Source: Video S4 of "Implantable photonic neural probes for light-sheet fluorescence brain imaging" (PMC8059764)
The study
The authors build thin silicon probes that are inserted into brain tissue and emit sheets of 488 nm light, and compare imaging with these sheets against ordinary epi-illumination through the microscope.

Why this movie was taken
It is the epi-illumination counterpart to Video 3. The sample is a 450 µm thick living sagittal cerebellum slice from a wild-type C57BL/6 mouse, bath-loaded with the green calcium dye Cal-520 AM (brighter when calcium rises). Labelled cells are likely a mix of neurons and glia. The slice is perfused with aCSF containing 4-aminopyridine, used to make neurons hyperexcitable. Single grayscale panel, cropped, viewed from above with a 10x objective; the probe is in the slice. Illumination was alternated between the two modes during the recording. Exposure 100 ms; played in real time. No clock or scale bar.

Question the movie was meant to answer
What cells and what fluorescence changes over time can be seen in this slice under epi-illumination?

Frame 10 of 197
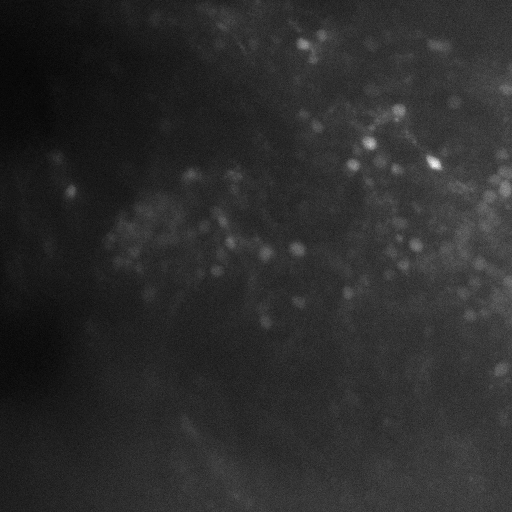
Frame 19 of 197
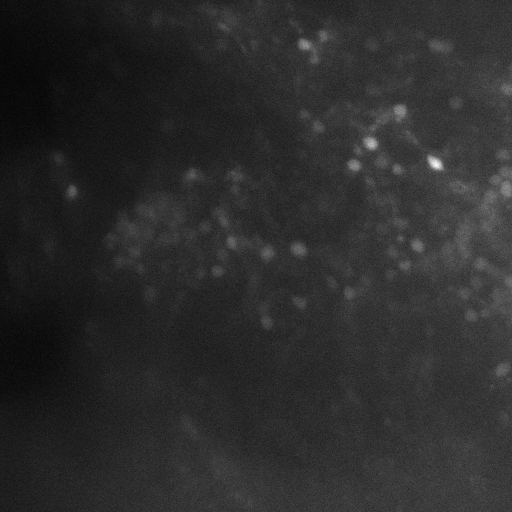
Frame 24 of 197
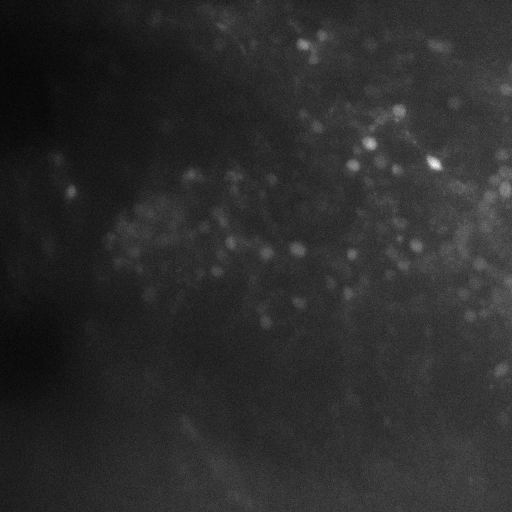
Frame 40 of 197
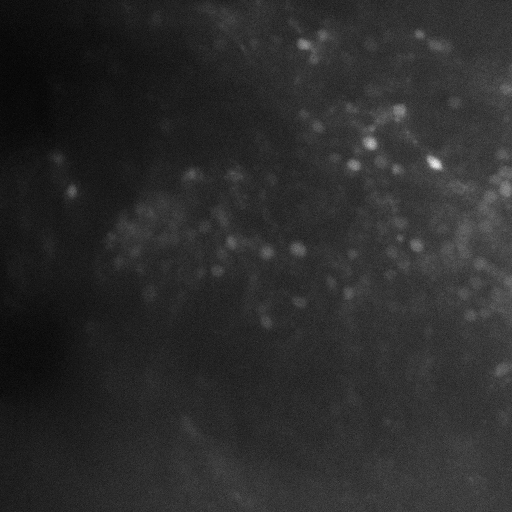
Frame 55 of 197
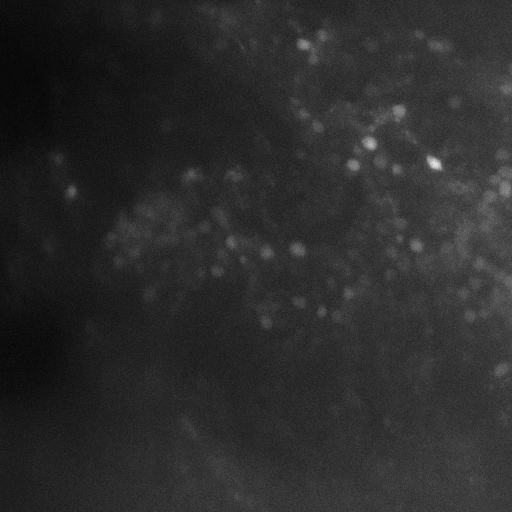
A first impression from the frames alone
Two distant tissue sites brighten together four times, with different rise shapes. Seen in the notes' traces: the sites, more than ten soma diameters apart, start together at frames 4, 18 and 166, and within one frame of each other at 59. At 166 the far patch peaks at once while the other climbs for several frames. They look more like tissue patches than sharp somata. Established: one mossy fibre forms several separated rosettes, and Golgi cell axons also spread widely. Inference: the pair may be terminals or neuropil fed by one axon, with different local calcium entry. That would be a functional link visible without labelling the axon.

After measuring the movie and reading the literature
Scattered spots flash together, perhaps one beaded fibre
In one slice of mouse cerebellum, four small spots spread over about 90 micrometres light up together again and again in two recordings, which would fit swellings along one unlabelled nerve fibre, although the link itself was not traced or tested.

What would prove a common fibre is missing. No tracer, blocker, marker or fast imaging exists for this slice, and the one test the files allow, a line joining the spots, found none. What is firm is the co-firing.

The first reader saw two distant places in a cerebellar slice brighten together four times. That is confirmed: A1 and B1, about 89 µm apart, step together at 4 of 4 events (frames 4, 18, 59, 166), and two further spots, A2 and B2, join all four. A fifth, M, joins 2 of 4.

The same field under light-sheet illumination (SD003) repeats it. Of twelve events, eleven detected in A1 and one added from A2 and B2, A2 and B2 join 12, B1 11 and M 8; three control cells score 0, 1 and 3. A stricter test gives B1 11 of 15 and M 10 of 15. In reverse, 8 of 8 B1, 10 of 10 A2 and 11 of 12 B2 steps match an event. Among 1,167 site pairs the top six are the six pairings of these four spots, no time shift comes near, and 0 of 44 other automatic sites match A1. Motion, flicker and chance do not explain this. It is still one group in one slice.

The cause is inferred. Timing within one frame rules out slow glial spread. Spacings of about 26 to 58 µm fit rosettes along a mossy fibre (PMC4676200), and A1 and B2 are elongated and fast, so one beaded axon is my leading reading, at about 0.55. Against it: no line; M is unreliable; A2 also rises alone near frame 132; A1 is small for a rosette; fainter spots in the band are not reliable and some lie elsewhere; and cut mossy fibres may not burst in 4-AP (hippocampus). A dendrite in the slice plane (0.2) or cells sharing an input (0.17) remain possible.

The different rises are real: B1 keeps climbing at 4 of 4 S4 events while A1 is near its peak at once, and its detected step is one frame later at 6 of 8 in SD003. They do not show different calcium entry. Both sites refill towards a ceiling, and B1 is round and soma-sized, so saturation, a longer train or a driven cell would serve equally.

The paper's Cal-520 figures (8, 13, 14) plot none of these sites, and by eye none of its 73 cells lies on them. The nearest paper opened, PMC3995049, allows for terminal signals in slice imaging but, in the passages read, does not group them. What is new is one well-repeated example.

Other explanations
1. Patches of one Purkinje, Golgi or interneuron dendrite in the slice plane: about 0.2. For: the extent fits a sagittal slice. Against: discrete spots with dark gaps and no visible trunk, though dim processes could be missed. Not excluded.
2. Separate granule cells sharing one input, terminals not imaged: about 0.17. For: B1 is soma-sized and slow. Against: A1 and B2 are elongated with fast rises; 0 of 44 other automatic sites match A1.
3. Golgi-cell axon: counted inside 'one axon' (0.55); nothing here separates it from a mossy fibre.
4. Network-wide or electrically coupled synchrony: about 0.05. Against: 0 of 44 other sites. One further site, (321,204), is weakly correlated (0.29, 0.43).
5. Glial wave or diffusing signal: about 0.02. About 89 µm within one roughly 0.1 s frame is too fast by established knowledge.
6. Illumination, motion or chance: about 0.01. Against: motion regression, 184 and 352 shifts, two illumination modes. Control cells step at 0/4, 0/4, 0/4 in S4 and 0/12, 1/12, 3/12 in SD003, so occasional chance matches do happen, but not 15-16 of 16.

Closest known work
NEAREST OPENED: PMC3995049: calcium imaging of many cells in acute cerebellar slice, stating that some granular-layer signals may come from presynaptic terminals. Same: tissue, bulk-type calcium imaging. Differs: stimulated, Fura-2, no grouping of distant spots in the passages read. LEFT AS NEW: one group of four distant spots, spontaneously active in 4-AP, that co-fire in two recordings.
PMC4676200 (opened): structure of EGFP-labelled mossy fibres in rat; rosettes 5-20 µm, myelin interrupted every 20-80 µm. Same geometry; structure, not calcium.
PMC11256220 (opened): 4-AP bursts recorded at single hippocampal mossy terminals (2.1 Hz; 0.087 Hz after cutting off the soma). Same drug; other fibre and method.
PMC4612437, PMC11741519 (not opened, abstracts): unipolar brush cells, a possible source inside the slice.
Grouping boutons of one axon by correlated calcium is, from memory, standard elsewhere; my search returned no such paper.

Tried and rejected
Connecting line between sites: path z no better than parallel offsets.
First SD003 seed map showed many weakly correlated cells, traced to light-sheet intensity fluctuation (gain 0.73-1.16); most vanished after correction.
First pair ranking by event coincidence did not put these sites on top; it was dominated by bright right-hand cells, read as motion jitter, and replaced by motion-regressed correlation.
Mean event map spots (330,280) and (420,210): each coincides with few events and is not among the median-map peaks.
Fainter 'beads': too unreliable per event to count.
Hazy cell (192,173): flat trace.

